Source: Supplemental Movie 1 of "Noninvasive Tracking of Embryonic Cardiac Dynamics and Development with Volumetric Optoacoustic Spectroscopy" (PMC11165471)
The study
The authors image mouse embryos inside living, isoflurane-anaesthetised pregnant CD-1 mice through the abdominal wall, using laser pulses and a spherical ultrasound detector array, to study the anatomy and function of the embryonic heart.

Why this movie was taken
It is part of the basic description of what the method can image. It shows one embryo at gestational day 16.5 as a single-panel 3D rendering whose viewpoint rotates, so some apparent changes in shape come from the rotation; maternal breathing can also move the tissue. No dye or genetic label is used. Signal at 800 nm comes from light absorption, mainly by haemoglobin, and reflects total blood, not oxygenation; black is little signal, red through orange to yellow-white presumably increasing signal. The legend says the view includes the heart, placenta, umbilical cord, abdominal region, brain vessels and spinal cord, but none is labelled in the frames. Volumes were acquired at 25 Hz (40 ms apart); the printed clock runs from 0.00 to 14.36 s. Scale bar 1 mm.

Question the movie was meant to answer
Which structures of the embryo and its surroundings can be seen in 3D, and what motion, if any, can be followed in them over time?

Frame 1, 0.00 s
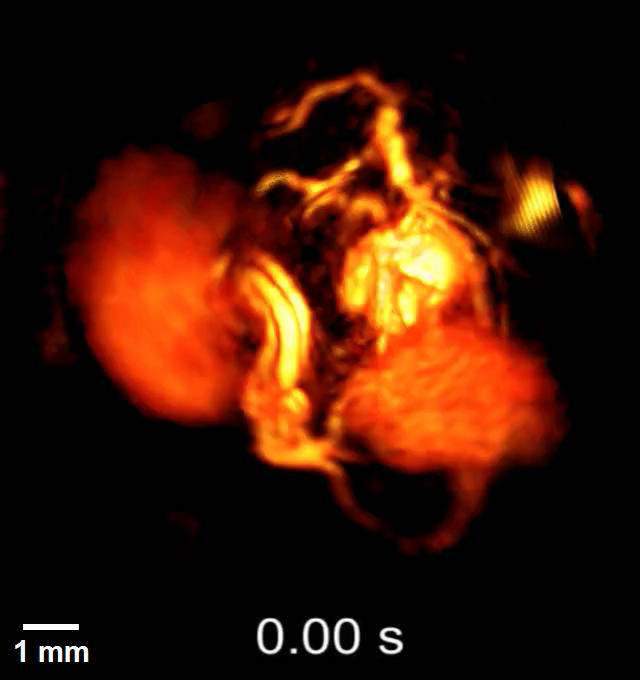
This is a mouse embryo about three days before birth, still living on its mother's blood supply through the placenta. Its heart pumps blood through the umbilical artery (single in the mouse cord, unlike the human pair; PMC11137303) to the placenta, where gas and nutrients are exchanged across thin tissue layers without mixing the two circulations; the umbilical vein returns oxygenated blood, partly through the liver, to the heart. Haemoglobin provides the contrast, so the blood itself draws the anatomy.

Nothing is labelled, so I infer identities from shape and connections. The lobed, strongest-absorbing mass, a little over 2 mm across, is most likely the heart, its separate lobes probably blood-filled chambers and great vessels. The broad, diffuse organ beside the embryo, nearly 5 mm long, fits the placenta, whose fine blood spaces blur together. Parallel vessels run from it toward the belly, as expected of the umbilical cord. The diffuse mass below the heart is probably mostly liver, blood-rich and still blood-forming at this age. Branching vessels beyond the heart appear to supply or drain the neck and head.

The heart and cord are well filled with blood, but one volume cannot show beating or cardiac phase. The coming volumes test whether chamber motion can be separated from maternal breathing and the rotating view.

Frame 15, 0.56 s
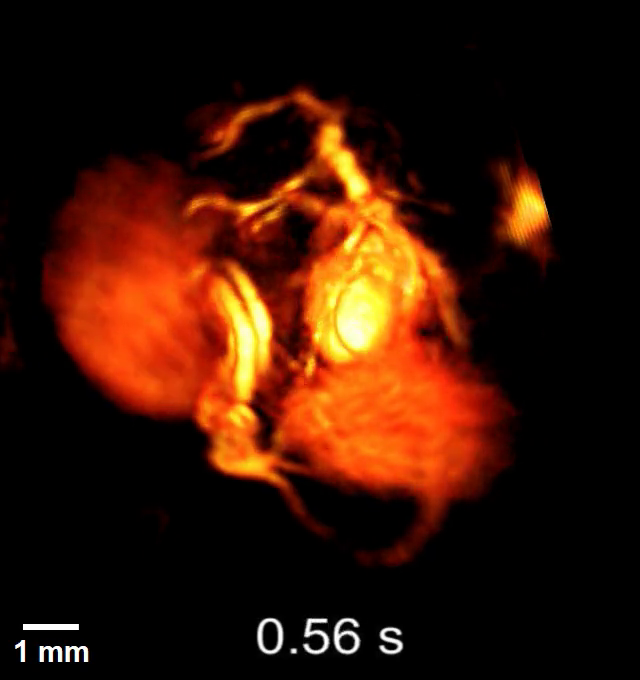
The embryonic heart is beating, and its chambers fill in alternation. The rounded chamber nearest the liver is fullest at 0.16-0.20 s, shrinks to a sliver by 0.36 s, and is large again at 0.52-0.60 s. The large lobe toward the neck and the smaller lobe nearest the cord do the reverse. The neighbouring cord and liver keep their form and only drift with the rotating view, so neither rotation nor maternal breathing explains this.

The chamber next to the liver is therefore probably a ventricle, and the other two lobes atria. The thin dark curve bordering the ventricle may be relatively bloodless septum.

The ventricle's sudden swellings come about 0.4 s apart, roughly 150-165 beats per minute. From 0.40 to 0.48 s the ventricle refills only partly while the atrial lobe stays large; one volume later, at 0.52 s, the atrium has emptied and the ventricle is full. That suggests atrial contraction completes filling, consistent with ultrasound of mouse fetuses, in which the atrial wave dominates ventricular inflow (PMC3951091). Valves are not resolved.

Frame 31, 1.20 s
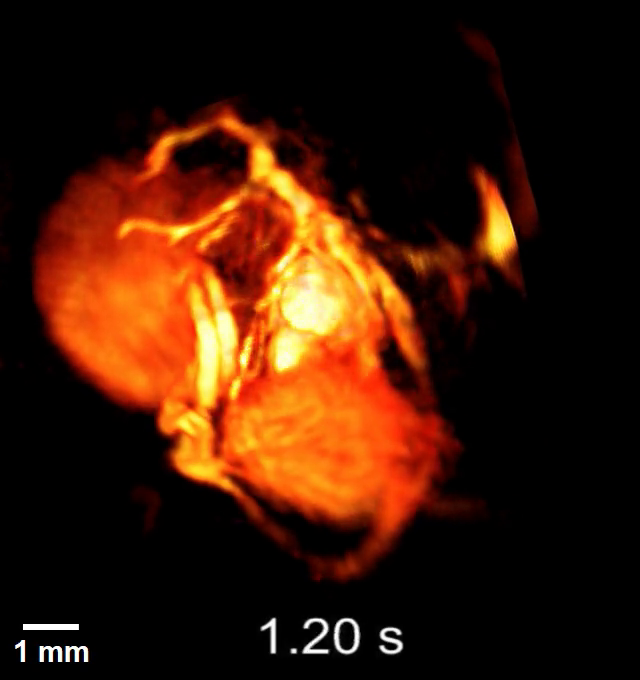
The heart completes at least one more full cycle, with filling still passing between two neighbouring chambers. From its full state at 0.56 s, the probable ventricle shrinks while the atrial lobe swells to a peak near 0.76 s. The ventricle is still only partly refilled at 0.88 s, jumps to full at 0.92 s as the atrium collapses, and by 1.20 s it is small again beside a distended atrium, so this volume lies near the end of ventricular ejection or just after it. Venous return probably fills the atrium while the valves to the ventricle are closed, storing blood for the next filling.

Successive filling steps remain about 0.4 s apart, so 150-165 beats per minute still holds. That lies between the averages ultrasound found in mouse fetuses under maternal isoflurane, about 148 at day 14.5 and 206 at day 17.5 (PMC3951091), toward the slower end. The thin dark curve now outlines the atrium too, so it may be chamber wall or a reconstruction edge rather than septum. The cord and the long vessels flanking the heart show no clear pulsation.

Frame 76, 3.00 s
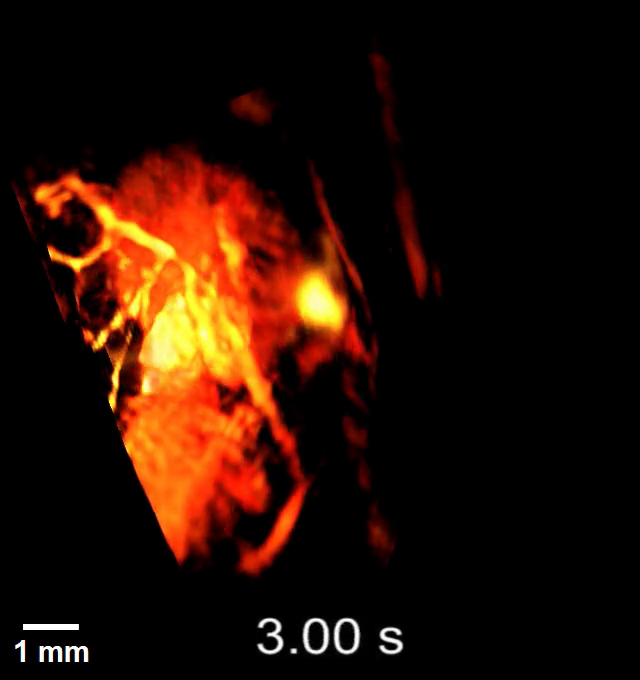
The heart keeps beating at a steady rhythm while the turning view opens up the embryo's trunk circulation. The ventricle beside the liver fills five times, being fullest near 1.28, 1.68, 2.08, 2.44 and 2.80-2.84 s, and between fillings the atrial lobe distends, as at 1.56, 1.96, 2.28, 2.72 and 3.00 s. The beats are therefore about 0.38 s apart, close to 160 per minute, with no missed beat.

Around 1.48 s the whole scene is carried about 0.2 mm headward and sideways and returns within about 0.3 s. The embryo moves as a body, so this is probably a maternal breath; the heart's filling neither waits for it nor is reset by it.

A long vessel now runs from the neck, behind the heart and liver, toward the lower body. There it approaches the arc that earlier led round the liver to the cord. This route fits the descending aorta feeding an umbilical artery, though total-blood signal cannot exclude veins. The cord and liver edge are lost to view clipping, not to blood loss.

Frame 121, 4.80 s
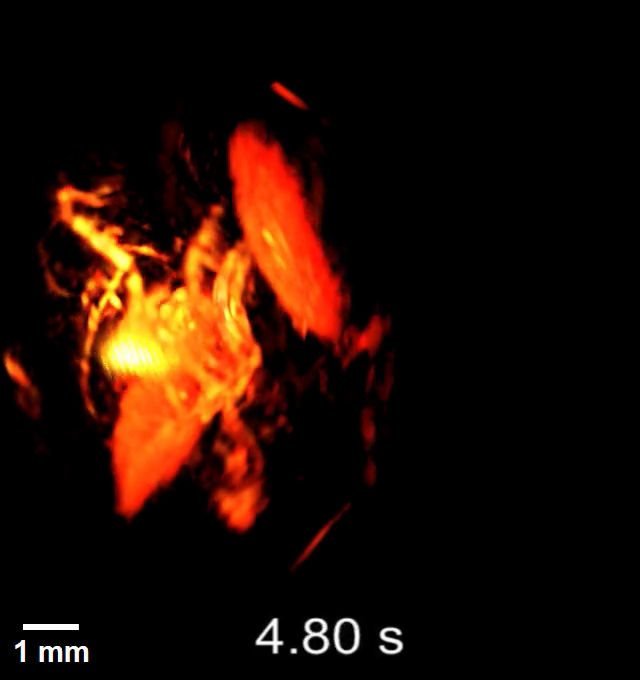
The embryo and placenta now separate into two organs joined by vessels. As the view turns, the placenta goes from a broad oval to a plate about 4 mm long and little over 1 mm thick: the same disc seen nearly edge-on, not contraction or blood loss. This disc shape strengthens its identification. By 4.80 s two or more parallel, curved vessels bridge from the tangle beside the heart to the face of the placenta nearest the embryo, where the umbilical cord should enter. The tangle is therefore probably looped cord overlying the trunk; arteries and vein cannot be told apart.

The heart keeps its rhythm: its lower lobe fills at 3.20-3.24 s, is small beside a large upper lobe by 3.44-3.52 s, fills again at 3.56-3.64 s, and is small once more at 3.92 s. Another probable maternal breath lifts embryo and placenta together by about 0.2 mm near 3.48 s, between two fillings.

From about 4.20 s an intense spot overlies the heart. This spot swept across the embryo opposite to the placenta's shift, so it lies at another depth, perhaps in maternal superficial tissue, and its brightness should not be read as chamber filling.

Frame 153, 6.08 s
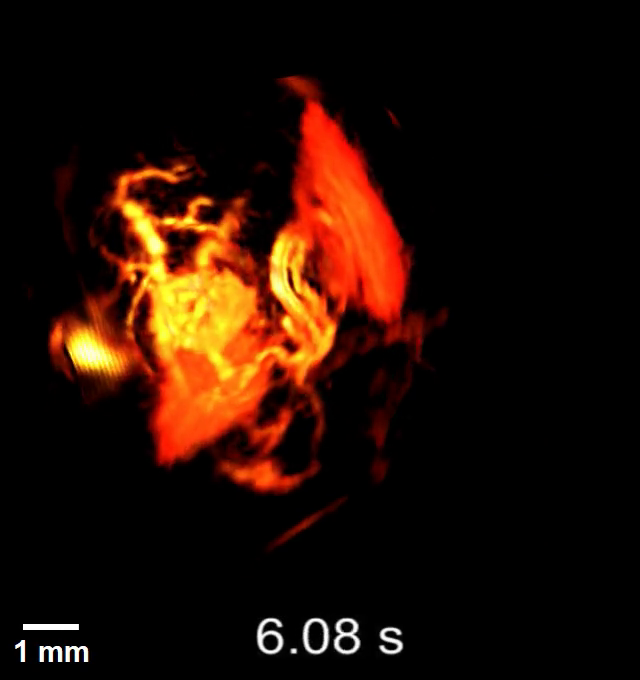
The embryo's lifeline is now laid out in one view: blood passes between placenta and trunk through a curved cord that stands clear of the heart. At least two blood-filled strands run side by side from the placenta's embryo-facing side, with a gap between them by 6.08 s, supporting the looped-cord reading. A mouse cord carries one umbilical artery and one vein (PMC11137303), so any extra strand may be a vitelline (yolk sac) vessel.

Near the belly the strands diverge. A tortuous vessel crosses toward the liver and a streak rises toward the heart, as an umbilical vein and ductus venosus might; a thinner arc bends to the lower body, perhaps arterial. Projected overlap could mimic either connection.

The heart still beats, seen now from another side: a smooth body on its cord-facing side emerges abruptly at 5.48 and again at 5.88 s, about 0.4 s apart, and blurs into the heart's texture in between. A probable maternal breath lifts embryo and placenta by about 0.2 mm near 5.24 s, well apart from both fillings.

The intense spot moves off the embryo, confirming it is not a chamber. The placenta's thinning, then broadening, is rotation. Cord calibre shows no clear pulsation.

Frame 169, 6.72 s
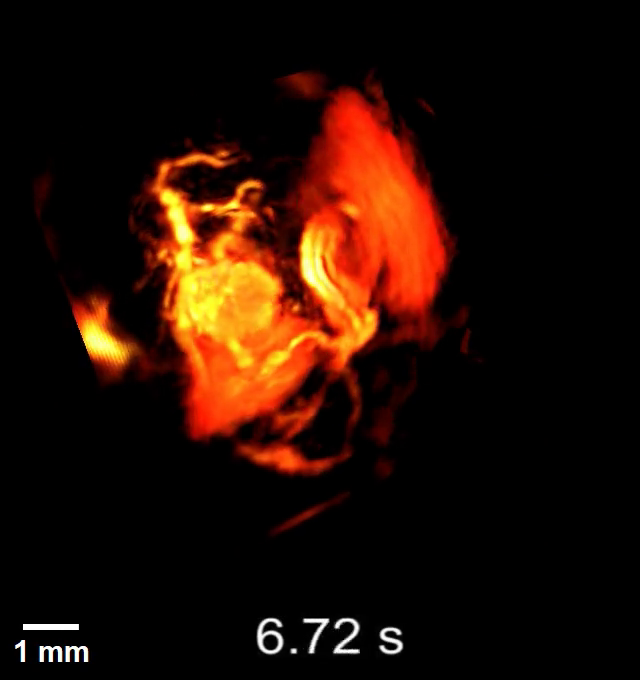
The heart's beat shows clearly in this view as one chamber repeatedly rounding up and losing its outline. On the cord-facing side of the heart, that chamber stands out abruptly as a smooth, rounded body at 6.24-6.28 s, loses its outline by 6.40-6.52 s, and rounds up again at 6.60 s to a little over 1 mm across. The interval of about 0.36 s continues the earlier rhythm. The chamber is probably filling each time it rounds. Rounding within about one volume and then fading more slowly is how the ventricle behaved in the first beats, and the roundings fall on the same unbroken series, so a ventricle is likelier than an atrium.

The cord strands and the stout vessel toward the neck show no clear pulsation, which does not exclude pulsatile flow, since small calibre changes may go unresolved.

The tortuous vessel from the cord and the streak toward the heart still converge over the liver as the view turns. This modestly favours a real umbilical vein-ductus venosus route over chance overlap. The broadening placenta reflects rotation.

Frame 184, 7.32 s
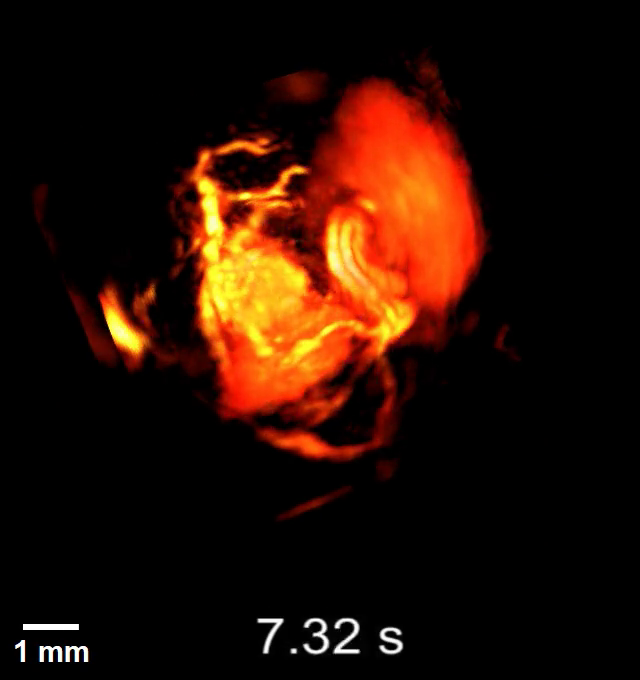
The embryonic heart completes another fill-and-empty cycle. Its cord-facing chamber is rounded at 6.72 s and loses its smooth outline by 6.80-6.92 s. It rounds up again abruptly at 7.00 s, stays full to about 7.12 s, then flattens by 7.20-7.32 s. The 0.4 s since the previous rounding gives about 150 beats per minute, within my earlier range.

The mother probably breathes during this beat: from about 6.80 to 7.12 s the embryo and placenta are lifted together by about 0.2 mm and return, while the thin streak below the embryo, perhaps maternal tissue, lengthens and shortens. The refilling falls inside this movement, so timing within this one beat cannot separate the two. The rhythm can: the chamber rounds every 0.4 s or so, including when the scene is still, whereas these shifts come about 1.7 s apart.

The cord strands keep their calibre and spacing, with no clear pulse. Two dark seams now suggest three strands, possibly an artery, a vein and either a vitelline vessel or an overlapping loop. The tortuous vessel still meets the cord and crosses the liver as the view turns, further supporting an umbilical vein route. The placenta broadens because it is turning toward face-on.

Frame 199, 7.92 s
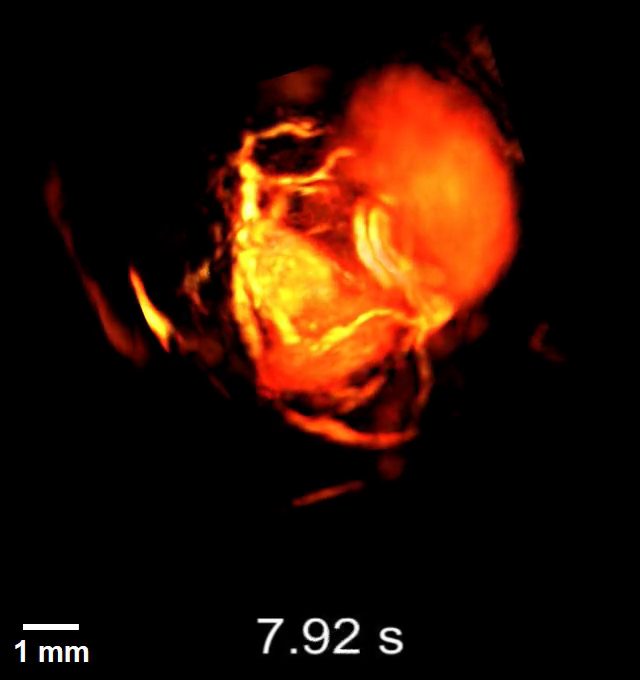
The embryonic heart keeps its rhythm, now without any maternal breath. Its cord-facing chamber rounds up at 7.36-7.40 s, turns more angular by 7.60 s, fills abruptly again at 7.76 s and is losing its outline by 7.92 s. Fillings about 0.4 s apart again give roughly 150-160 beats per minute. The embryo does not jerk and the streak below it keeps its length throughout, so breathing cannot be the cause of the shape change. The fast rounding and slower fading again fit a ventricle better than an atrium.

The cord strands hold their calibre, but the second dark seam becomes less distinct as the view turns, so my count of three strands is less secure. The strands, the tortuous liver vessel and the lower-body arc still meet at one point, which is probably where the cord enters the belly and its vessels diverge. Two side branches also stay attached to the stout neck vessel, suggesting true branching toward the head. The placenta broadens further through rotation.

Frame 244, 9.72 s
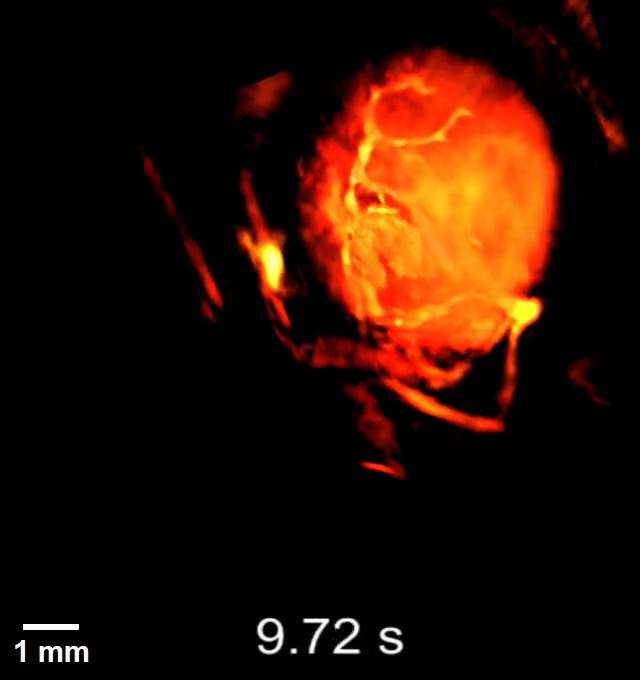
The placenta swings in front of the embryo, while the vessels linking the two remain connected. The placenta shows an almost round face about 4.5 mm wide, the same disc seen face-on rather than swollen with blood. The cord strands narrow into one and fade against it by 9.72 s, probably overlap and foreshortening rather than lost flow.

The junction of cord, liver vessel and lower-body limb travels with the heart, not the placenta, supporting it as the umbilicus. Its stronger signal probably reflects vessels seen end-on. A thin limb still descends from it and turns sharply into the stout arc toward the back, the route expected of an umbilical artery meeting the lower aorta.

The mother probably breathes near 8.80 s, when the streak below the embryo bends and the embryo is lifted about 0.2 mm; 1.84 s since the last apparent breath is plausible under isoflurane. The heart's chamber fills once more at about 8.08-8.12 s, on schedule, but as the placenta covers the heart its later beats can no longer be told from rotation.

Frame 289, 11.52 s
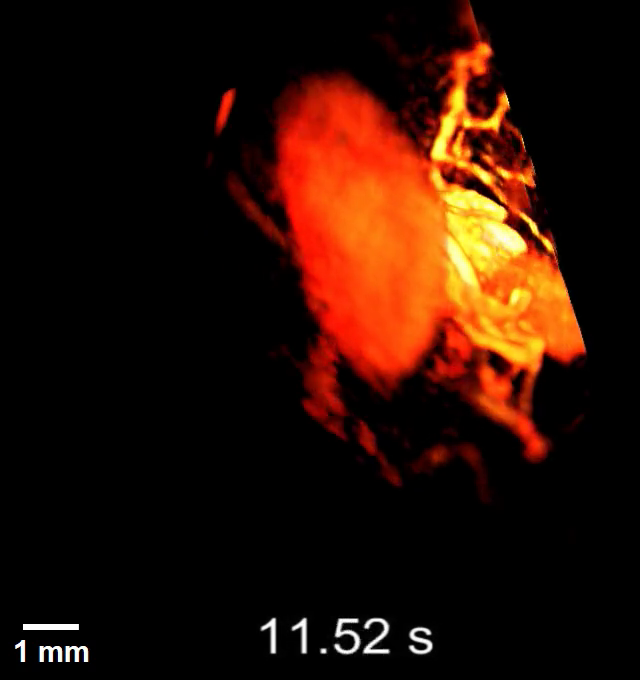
The embryo emerges from behind its placenta, and its circulation stays connected throughout. The heart's outlines fade into the placental disc by 10.32 s, then reappear beyond its edge from 10.64 s, so the placenta lies nearer the viewer. The disc's narrowing by 11.52 s is rotation, and its blood signal shows no clear pulse. A probable maternal breath lifts the embryo about 0.2 mm near 10.96 s.

The compact bright junction at the presumed umbilicus unfolds into a band running from the placental side to the belly, supporting vessels seen end-on rather than a local blood pool. The limb to the lower-body arc stays attached, as expected of an umbilical artery. The neck vessel's branches also persist, favouring real branching toward the head.

By 11.52 s the heart shows at least two strongly absorbing lobes, probably blood-filled chambers, beside the more diffuse liver. Their appearance mixes uncovering with any beating, so cardiac phase cannot be read.

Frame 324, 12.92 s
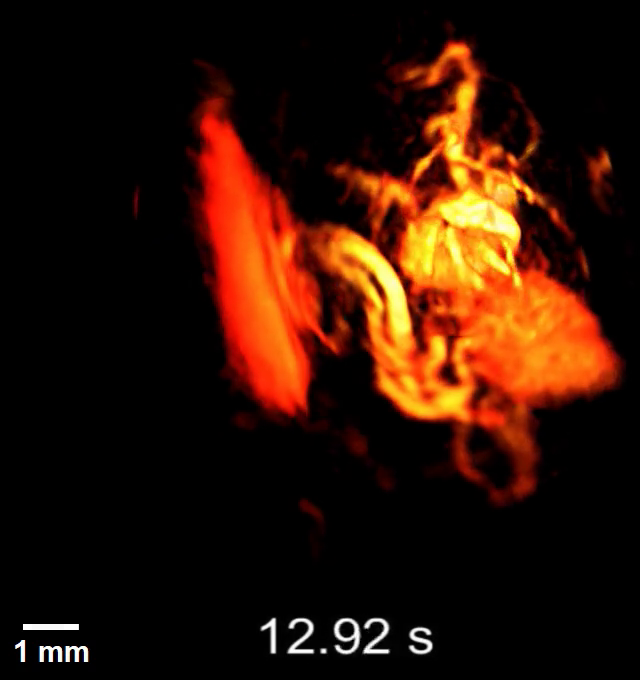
The embryo's whole supply line now stands open, from the placenta through an arched cord about 5 mm long in projection to the belly. As the placenta turns edge-on, fine vessels emerge along its embryo-facing side around the cord's attachment. They are probably chorionic-plate vessels, which spread fetal blood into the exchange region and collect it again. The cord fades just before it reaches the placenta while its downstream strands stay strong, so weak detection there is likelier than interrupted flow.

The strands curve around each other, which makes counting unreliable. Below the umbilicus, the lower-body limb and arc open into a loop, supporting an umbilical artery turning back toward the aorta. Two short, tortuous vessels rise beside the umbilicus: one reaches the liver, as an umbilical vein would, while the other ends bluntly and may be a loop or a vitelline vessel. A branched vessel beside the heart may supply or drain a forelimb.

The heart's alternation is readable again: the region beside the liver rounds up near 11.92, 12.32 and 12.68 s, and the lobe toward the neck dominates in between, as at 12.04-12.08, 12.48-12.64 and 12.92 s. Fillings still come 0.36-0.40 s apart. A probable maternal breath shifts the embryo near 12.48 s without interrupting them.

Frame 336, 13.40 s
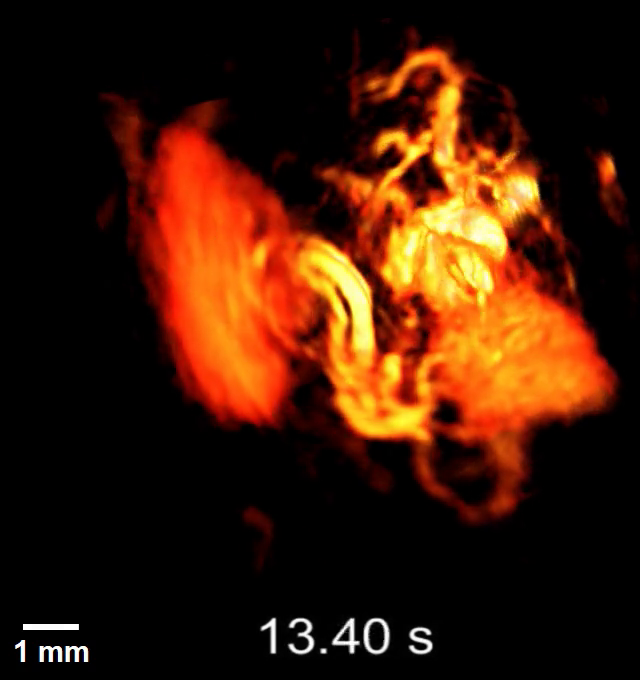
The embryonic heart completes about one beat, and the filling exchange between its chambers stands out clearly. At 12.92-13.00 s the lobe toward the neck is prominent and the region beside the liver is narrow and angular. By 13.08-13.16 s that region has swollen into a rounded body, then it shrinks from 13.20 s as the upper lobe stands out again. This matches the early atrium-ventricle alternation. The upper lobe's return after roughly 0.3-0.4 s fits the earlier rhythm, and the smooth turn of the neighbouring liver and cord cannot explain the reversal.

The cord strands keep their calibre and the gap between them, with no clear pulse. Near the placenta, the cord now meets a weaker, dome-shaped region bordered by fine curved vessels, probably the chorionic plate or folded membranes carrying vitelline vessels. The cord's placental end shows more strongly here, supporting weak detection over interrupted flow. The placenta broadens through rotation. A bright patch growing beside the upper heart is probably the intense superficial spot turning back into view, so I do not read it as filling.

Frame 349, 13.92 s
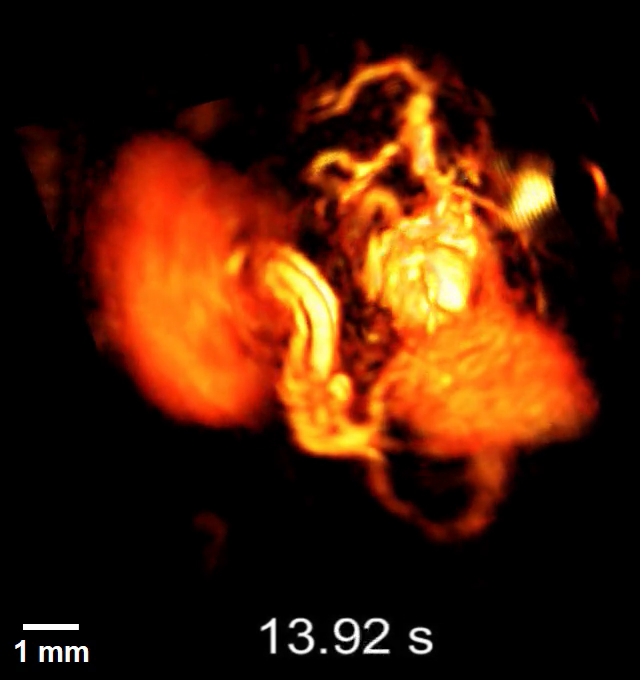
The embryonic heart keeps handing blood between two regions in regular alternation. The region beside the liver, narrow at 13.40 s, fills in one volume at 13.44 s, is angular again at 13.64-13.76 s with the upper lobe prominent, and is full once more by 13.84-13.92 s. With the filling at 13.08 s, this makes three successive fillings about 0.36-0.40 s apart, close to 160 beats per minute and within the earlier range. The reversal favours contraction over the steady turn of the view, with the lower region probably a ventricle. The scene as a whole makes no breathing jerk here, so the alternation belongs to the heart alone.

The cord strands keep their gap and calibre. The blunt short vessel beside the umbilicus shrinks into a rounded bright end while its neighbour stays joined to the liver, so it is probably a cord or vitelline loop seen end-on.

The bright patch beside the heart separates from it as the embryo turns, as expected of the superficial spot. The placenta broadens through rotation.

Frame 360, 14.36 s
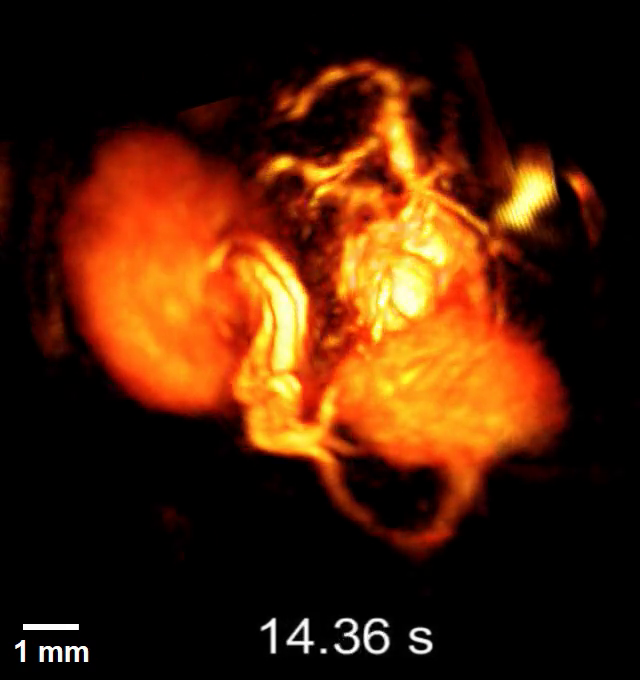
The embryonic heart completes one more full beat and shows that filling ends abruptly. From 13.92 s the lower chamber narrows while the lobe toward the neck swells to its largest at 14.08 s, probably ventricular ejection as venous blood collects in the atrium. At 14.16 s the lower chamber is only partly refilled and the upper lobe still large; one volume later, at 14.20 s, the lower chamber is big and round and the upper lobe small. A transfer this fast fits atrial contraction topping up the ventricle, as inferred from the first beats. A probable maternal breath shifts the embryo at about the same moment, but the same one-volume jump occurred at 13.44 s with the scene still, so breathing is not its cause. By 14.36 s the upper lobe is enlarging again.

The smaller lobe on the cord side also stands out at 14.00-14.16 s and merges away by 14.20 s, so the two atria probably fill and empty together. Filling steps 0.36-0.40 s apart give roughly 150-165 beats per minute.

The cord strands show no clear pulse. The rounded end beside the umbilicus now merges with them, favouring a cord loop. The view has come full circle, and organs and vessels lie as they did at the start.

